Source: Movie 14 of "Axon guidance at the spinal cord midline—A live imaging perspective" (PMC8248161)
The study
The authors culture intact spinal cords from chicken embryos and film single dI1 commissural axons at the floor plate, the ventral midline structure that is their intermediate target.

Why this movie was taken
It is a higher-magnification look at growth cones at the floor-plate exit site, in otherwise unmanipulated tissue. Embryos were electroporated on one side at HH17-18, and cords were dissected at HH22 and embedded ventral side down. dI1 neurons express membrane-bound (farnesylated) tdTomato under the Math1 enhancer, shown dark on white. Black arrowheads mark followed growth cones; the dashed line marks the floor-plate exit. The caption's labels are r, rostral; c, caudal; d, dorsal; v, ventral, so more than one viewing axis may appear. Spinning disk stacks (×40 silicone oil objective, 3D deconvolved) were taken every 5-15 min; the exact interval here is not stated. The clock is in hours. Scale bar 10 µm.

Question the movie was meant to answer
What do the shape, orientation and activity of dI1 growth cones look like around the floor-plate exit, and do they vary over time?

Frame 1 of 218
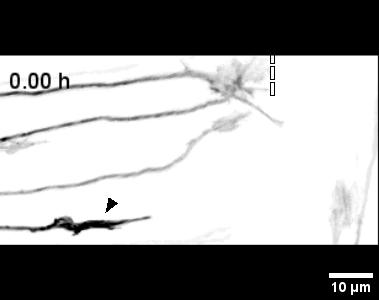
DI1 commissural neurons are steering their axons across the floor plate, the midline strip of glia-like cells that serves as an intermediate target. Each growth cone explores with actin-based filopodia and thin lamellipodia, while the microtubule-filled shaft consolidates behind it. Other work shows that attraction and contact adhesion bring these axons in, that growth cones then gain sensitivity to repellents such as Slits, which helps expel them, and that Shh and Wnt gradients then help turn them rostrally along the contralateral border. The film asks how growth cones change shape as they meet that choice point. Farnesylated tdTomato outlines their membranes, including fine protrusions.

At the start, neighbouring axons are at different stages. The followed growth cone is still short of the exit line, slim and compact, with one long leading process aimed at the exit, a form consistent with directed advance. Its strong signal probably reflects high reporter expression. Other axons run roughly parallel to it, and at the exit itself at least one growth cone has spread into a broad, many-fingered fan, though two axons converge there and their membranes overlap. Beyond the exit, a faint growth cone and axon already lie nearly perpendicular to the crossing axons, suggesting longitudinal growth. One frame cannot show speed or turning.

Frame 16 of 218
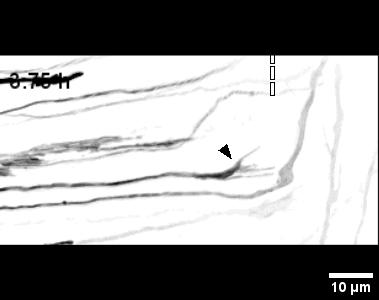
The first followed growth cone completes its exit and longitudinal turn, changing shape at the choice point. It advances at roughly 25-30 µm/h, passes the exit level by 1.25 h, and by 1.5 h has flared into a broad hand: a large lamella toward the side it will take and an opposing lobe about a third as big. By 2.25 h the favoured side stretches about 20 µm along the border; by 2.5 h the axon has turned sharply and the opposing lobe is gone, and the growth cone leaves the field by about 3.5 h. This looks like sampling before one side is stabilised, probably by actin and microtubule capture. The direction, presumably rostral, fits graded Shh and Wnt cues, which this movie does not test.

A separate, paler growth cone enters along the border from the opposing side at 1.75 h, overlaps the followed one until 2.25 h, then runs on the same way on its own axon farther out. Some of the opposing membrane at 2 h is therefore not the followed cell's.

A second followed growth cone remains slim while crossing, more slowly (about 18 µm/h), and near the exit it now bends the same way and extends several filopodia. That repetition suggests enlargement depends on position. One upper axon turned slightly before the line, so the turning point varies between axons.

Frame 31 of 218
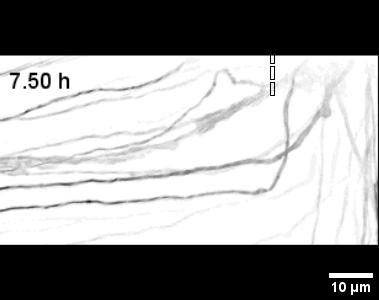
The second followed growth cone repeats the sample-then-commit sequence at the exit, but leans the other way first. It slows to roughly half its crossing speed and bristles with filopodia by 4.5 h, radiating in nearly all directions at 5.0 h. At 5.25 h its broadest lamella reaches about 10 µm along the border away from the side it will take, with nearly twice the membrane area of the favoured side. The two sides then even out, and at 5.75 h long filopodia still point both ways. By 6.0 h its bulk has swung toward the first one's side while a single process trails about 14 µm behind; it has turned by 6.25 h and left the field by 7.0 h. The bend noted at 3.75 h was therefore exploratory, and the largest lamella does not fix the choice. The pause probably allows opposing cues to be compared before microtubules invade the favoured side.

A follower apparently tracks this axon. Past the exit at 6.5-6.75 h it seems to spread pale, thin protrusions too, so following an axon may not replace sampling. The first axon's corner sharpens but hardly shifts relative to its neighbours.

Within the floor plate, two pale growth cones travel side by side, broaden about 15 µm short of the exit at 5.25 h, then lengthen again; one reaches the exit and widens there while the other lags. A beaded process shortens and disappears, through retraction or degeneration.

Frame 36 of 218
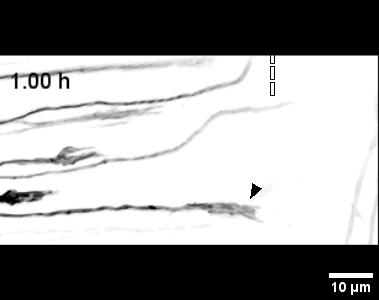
The clock has restarted at 0.00 h and the axons match the opening, so the film is replaying the same cells, not showing a second wave. This pass refines the exit sequence. The uppermost fan sends processes both ways along the border at 0.00 h; its opposing process shortens by 0.25 h and is gone by 0.50 h, when the axon below has turned. Loss of the disfavoured filopodia thus accompanies commitment within half an hour, probably as their adhesion or actin support fails.

The followed growth cone advances about 25 µm in the hour, yet splays into several fingers by 0.25 h, nearly 20 µm short of the exit, then lengthens again. A neighbour deep in the floor plate likewise changes from streamlined to bunched between 0.75 and 1.00 h. Position therefore does not set shape alone, which qualifies my earlier reading: brief remodelling occurs during crossing.

Beyond the exit, the faint growth cone advances along the border at about 20 µm/h in the direction the others turn, confirming longitudinal growth.

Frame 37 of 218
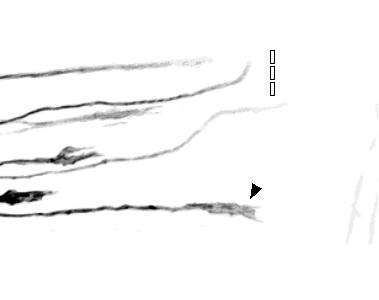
The dI1 axons did not visibly change here: every growth cone keeps the position and protrusions it had at 1.00 h, so this is the same moment held on screen without its clock, and no speed or turn can be read from it. The faintest membranes, including the pale process below the followed axon and parts of the longitudinal axons beyond the exit, fade or break up together while bright axons stay put. That points to a change in display contrast, not to retraction or degeneration.

The held moment does show how differently growth cones are shaped at one time. The followed one is still elongated, about 17 µm long, with its splayed tip only 2-3 µm short of the exit. A neighbour almost 40 µm short is already forked into two forward-pointing lobes, probably reflecting local actin remodelling or contact with nearby axons or floor-plate cells. Both lobes point along the crossing path, unlike the two-way spread along the border seen at the exit.

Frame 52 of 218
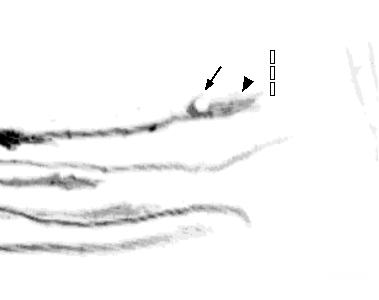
The followed growth cone is probing in depth as well as along its crossing path. The axons reverse their order and the longitudinal ones swing with them because the stack, apparently still held at 1.00 h, is being rotated; nothing here is growth or bundling. The side view shows a stout protrusion rising almost perpendicular from the growth cone's rear, roughly 7 µm long, though axial blur may stretch it. The elongated profile I described earlier from one direction was therefore incomplete.

The axons curve the same way as this protrusion, as they would in a commissure following the ventral cord wall, so it probably points dorsally among floor-plate cells. It may be an actin-based probe or an adhesive hold while the tip advances; one moment cannot separate these. Its hooked shape could be wrapping an unlabelled cell process.

The pale neighbour climbs steeply in the same direction near the exit, whereas the turned axon's bend lies mainly along the longitudinal axis, so exit paths differ in three dimensions.

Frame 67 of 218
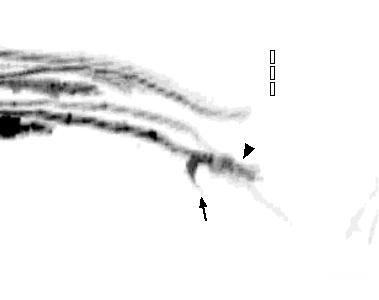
The growth cones still do not advance. The same 1.00 h moment is being turned about the crossing axis, on through the reversed face-on view and past the second edge-on view, which makes the axons bunch and then swap order without any fasciculation.

The followed growth cone's rear protrusion disappears face-on, when it points along the line of sight, and shows fully from the side as a broad base tapering to a fine tip, about 8-9 µm long. It is therefore a real out-of-plane extension, probably an actin-rich probe ending in a filopodium. My earlier suggestion of wrapping another process is weakened, because the apparent ring was open.

Near edge-on, the axons arch together and the pale one descends steeply past the exit in the direction the protrusion points, presumably dorsally, so the growth cone may be sampling that route or gripping floor-plate cells. The forked neighbour in the floor plate looks comparatively flat, with no similar spike, so probing in depth differs between growth cones at one moment. It need not belong to the exit zone: another film of this study shows a dI1 growth cone raising several dorsal filopodia while still inside the floor plate.

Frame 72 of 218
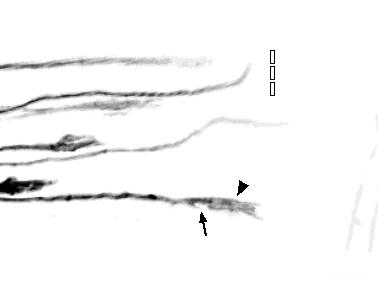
The dI1 growth cones are still held at 1.00 h, so nothing has grown or retracted; the stack is turning back toward face-on, and the axons that seemed to converge separate again.

The followed growth cone's rear probe shortens smoothly to a stub as its axis swings into the line of sight, which again marks it as a depth-directed extension. The tip's fine forward filopodia lie mostly in the crossing plane, so this one growth cone samples ahead and in depth at once, probably with separate actin-based protrusions.

The neighbour deeper in the floor plate does the opposite: a thin slab from the side, it opens face-on into two lobes around a small clear gap. It therefore spreads mainly within the crossing plane, perhaps around an unlabelled floor-plate cell process, though the gap could simply be thin membrane.

The pale axon, which plunged steeply from the side, also shifts along the longitudinal axis before levelling off, so its exit path combines both directions.

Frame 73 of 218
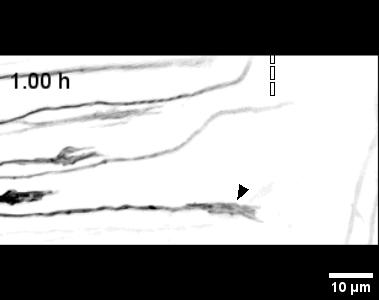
The dI1 growth cones have not advanced. The clock again reads 1.00 h and the axons are back in their original face-on arrangement, which confirms that the intervening changes were one moment seen from different angles. The pale process below the followed axon is visible again, so its earlier fading was not retraction or degeneration.

Face-on, the followed growth cone once more looks like a slim, forward-directed tip splayed into a few fingers, and its depth-directed rear probe is hidden. Growth cones called streamlined in the earlier flat views may therefore also have been sampling dorsoventrally.

The forked neighbour deeper in the floor plate now shows two forward-pointing lobes separated by a cleft that is open in front, so it does not fully encircle anything. It could still straddle a floor-plate basal foot: in another film of this study, with floor-plate cells labelled, a dI1 growth cone forks in the same open-fronted way around one. Here the glia are unlabelled, so two independently supported, probably actin-rich protrusions remain possible. The pale axon's bend near the exit again appears mostly longitudinal, its steep depth component lost from this direction.

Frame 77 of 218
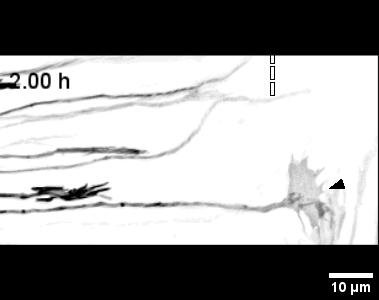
The followed growth cone has stopped advancing across and is sampling the border. It flares forward at 1.25 h. By 1.50 h, just past the exit, it has swung its spread perpendicular to its axon, with a broad, spiky lamella toward the side neighbouring axons take and a lobe about a third as large opposite. Its base then creeps only about 3 µm in half an hour, while its protrusions remodel. In this cell the eventual side is therefore favoured before the shaft bends, probably through stronger adhesion or actin support there. It is not a rule, because the second followed growth cone was broadest on the opposite side an hour before it turned.

The pale growth cone seen in the first pass running along the border arrives from the opposite side by 1.75 h and overlaps it, so contact may also influence its shape.

Inside the floor plate, the forked neighbour bunches, then streamlines to about 20 µm while advancing about 10 µm, so its fork was transient. The strongly labelled neighbour instead splays into several fingers, again showing that remodelling does not require the exit.

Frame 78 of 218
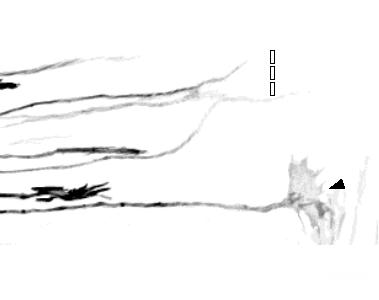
The dI1 axons have not moved. Every growth cone keeps its 2.00 h position and finger pattern, so this is the same moment held without its clock. The faintest processes thin out or break up together while the strongly labelled axons stay intact, which again points to display contrast rather than retraction.

The held moment pairs two growth-cone states. At the exit, the followed one is a thin, spiky sheet reaching about 10 µm along the border, perpendicular to its shaft, whereas the streamlined neighbour inside the floor plate is about 20 µm long and only 1-2 µm wide. The spread one is paler, probably because its membrane is flattened into a thin lamella, although its shaft and other axons also pale toward the exit, so greater depth may contribute. The overlap with the separate pale growth cone on the opposite side remains unresolved: contact cannot be told from simple crossing at different depths in this view.

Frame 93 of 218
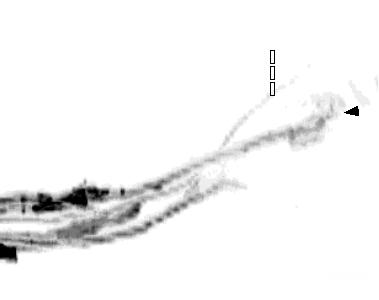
The growth cone at the exit has spread into a thin sheet along the border, while its axon climbs dorsally. Nothing has grown: the 2.00 h stack is being turned, so the apparent bundling is perspective. Nearly edge-on, with dorsal marked, its broad lamella collapses to a band along the shaft, so sampling is now mainly rostrocaudal, unlike the depth probe at 1.00 h. It probably lies against a surface such as floor-plate basal endfeet or the basal lamina. The pale opposing growth cone collapses onto nearly the same level, making contact more plausible but not proven.

All exiting axons rise dorsally, the pale one most steeply, which supports my reading that the earlier probe pointed dorsally.

My description of the streamlined neighbour as only 1-2 µm wide was incomplete: from the side its rear is a blade several µm deep, though axial blur exaggerates this. It may be squeezed between floor-plate cells. The strongly labelled neighbour also carries a short dorsal spike, so depth probing is not confined to the exit.

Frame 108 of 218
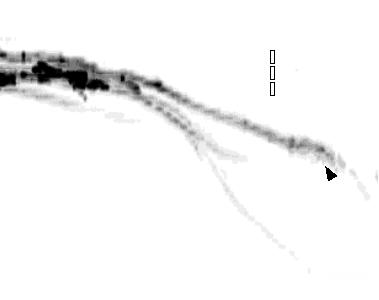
The dI1 growth cones are still held at 2.00 h. The stack turns through face-on to the opposite edge-on view, so no axon has grown, bundled or bent, and dorsal should now lie on the flipped side.

The followed growth cone's sheet, widest face-on, collapses almost completely into a band 4-5 µm thick or less, since axial blur thickens it. The residual width in the earlier side view was therefore mostly tilt. It is spreading along a surface, probably basal endfeet or basal lamina, and its tip hooks dorsally toward the longitudinal axons, which continue the same curve, as expected along the ventral cord wall. The pale opposing growth cone folds into the same band, strengthening but not proving contact.

Two depth features survive the flip: the strongly labelled neighbour's spike, about 3 µm, and the streamlined neighbour's blade, thin face-on and deep from either side. The pale axon climbs at roughly 50° against 25° for the followed one, so commissural axons leave by different dorsal routes.

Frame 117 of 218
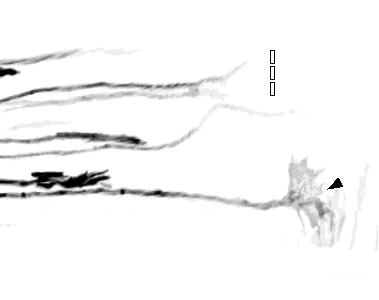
The dI1 growth cones are still held at 2.00 h. The stack is turning back to face-on, so the axons separate without losing any fasciculation, and no protrusion grows.

As the followed growth cone opens from a thin band into its sheet, its two sides prove to differ. The broad lamella toward the side its neighbours take springs from the end of the shaft and lies almost level with it. The dorsal hook seen edge-on corresponds to the darker, finger-like material on the opposite side, slightly farther out. My earlier statement that the growth cone's own tip hooks dorsally is therefore uncertain, because that material may include the overlapping pale growth cone. If so, the favoured side holds a flat, probably adherent, actin-rich sheet, while the other holds mixed or bundled processes.

The streamlined neighbour's blade narrows smoothly to a line, and the strongly labelled neighbour's block resolves into separate forward fingers, so within the floor plate one growth cone is flattened in depth while the other also fans across the crossing plane.

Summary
DI1 growth cones cross the floor plate, sample the border where they exit, then commit to one longitudinal direction. The followed growth cone was slim at 0.00 h and advanced about 25 µm in the first hour. It flared at 1.25 h and by 1.50 h had spread perpendicular to its shaft, more toward the side its neighbours take. It barely advanced until 2.00 h, had turned by 2.5 h and left the field by about 3.5 h. A second crossed more slowly, radiated filopodia at 5.0 h, was broadest on the opposing side at 5.25 h, yet turned the same way by 6.25 h. That direction is presumably rostral.

Actin-based protrusions probably sample the surroundings before adhesion and microtubule entry stabilise one side. Other work implicates Robo/Slit signalling in exit and Shh and Wnt gradients in turning [PMC10617602]; this movie tests neither.

Rotations of the stacks held at 1.00 and 2.00 h showed a dorsal probe becoming hidden face-on and the later spread collapsing to a thin sheet. My observations extend to frame 117.

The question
The movie answers clearly that shape, orientation and activity vary over time, but only partly how typical the sequence is. Growth cones are mostly elongated and forward-pointing while crossing (frames 1, 36), enlarge and extend protrusions both ways along the border at exit (seen in the intervals ending at frames 16, 31 and 77), then narrow and turn. At 1.00 h the followed one also probes dorsally (frames 52, 67, arrowed in 72); by 2.00 h it is flattened along the border (frames 93, 108). Position is not the sole control, since growth cones also broaden or fork inside the floor plate. Few cells were followed, and a separate growth cone passing along the border complicates the 2.00 h shape.

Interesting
1. The larger lamella does not reliably predict the turn. The first growth cone had about three times more membrane on its future side at 1.50 h, but the second had nearly twice as much on the opposing side at 5.25 h, and kept a process about 14 µm long pointing that way as it swung round at 6.0 h. Commitment may depend on what enters or anchors a protrusion rather than on its size. Confidence is moderate, from two cells with some overlapping membranes. Image actin and microtubule plus ends together, mark neighbours in a second colour, and perturb Wnt or Shh signalling.

2. The forked growth cone inside the floor plate becomes a streamlined blade, narrow face-on but several micrometres deep, between 1.00 and 2.00 h. Other work shows crossing growth cones thin rostrocaudally and elongated dorsoventrally between pillars of floor-plate glia [PMC7775108], and another film of this study shows a fork around a labelled basal foot. The reshaping is clear; confinement here is inferred, and axial blur exaggerates depth. Label floor-plate membranes and measure contacts, using faster imaging.

3. A follower axon tracks the second growth cone's path yet apparently still spreads thin protrusions past the exit. In another film of this study a second axon, arriving along the first, also enlarged before turning. Contact with an earlier axon may therefore not replace sampling. Confidence is low, because the follower is pale and its contact unproven. Compare isolated and following axons, ablate the leader with a laser, or reduce adhesion molecules such as NgCAM.

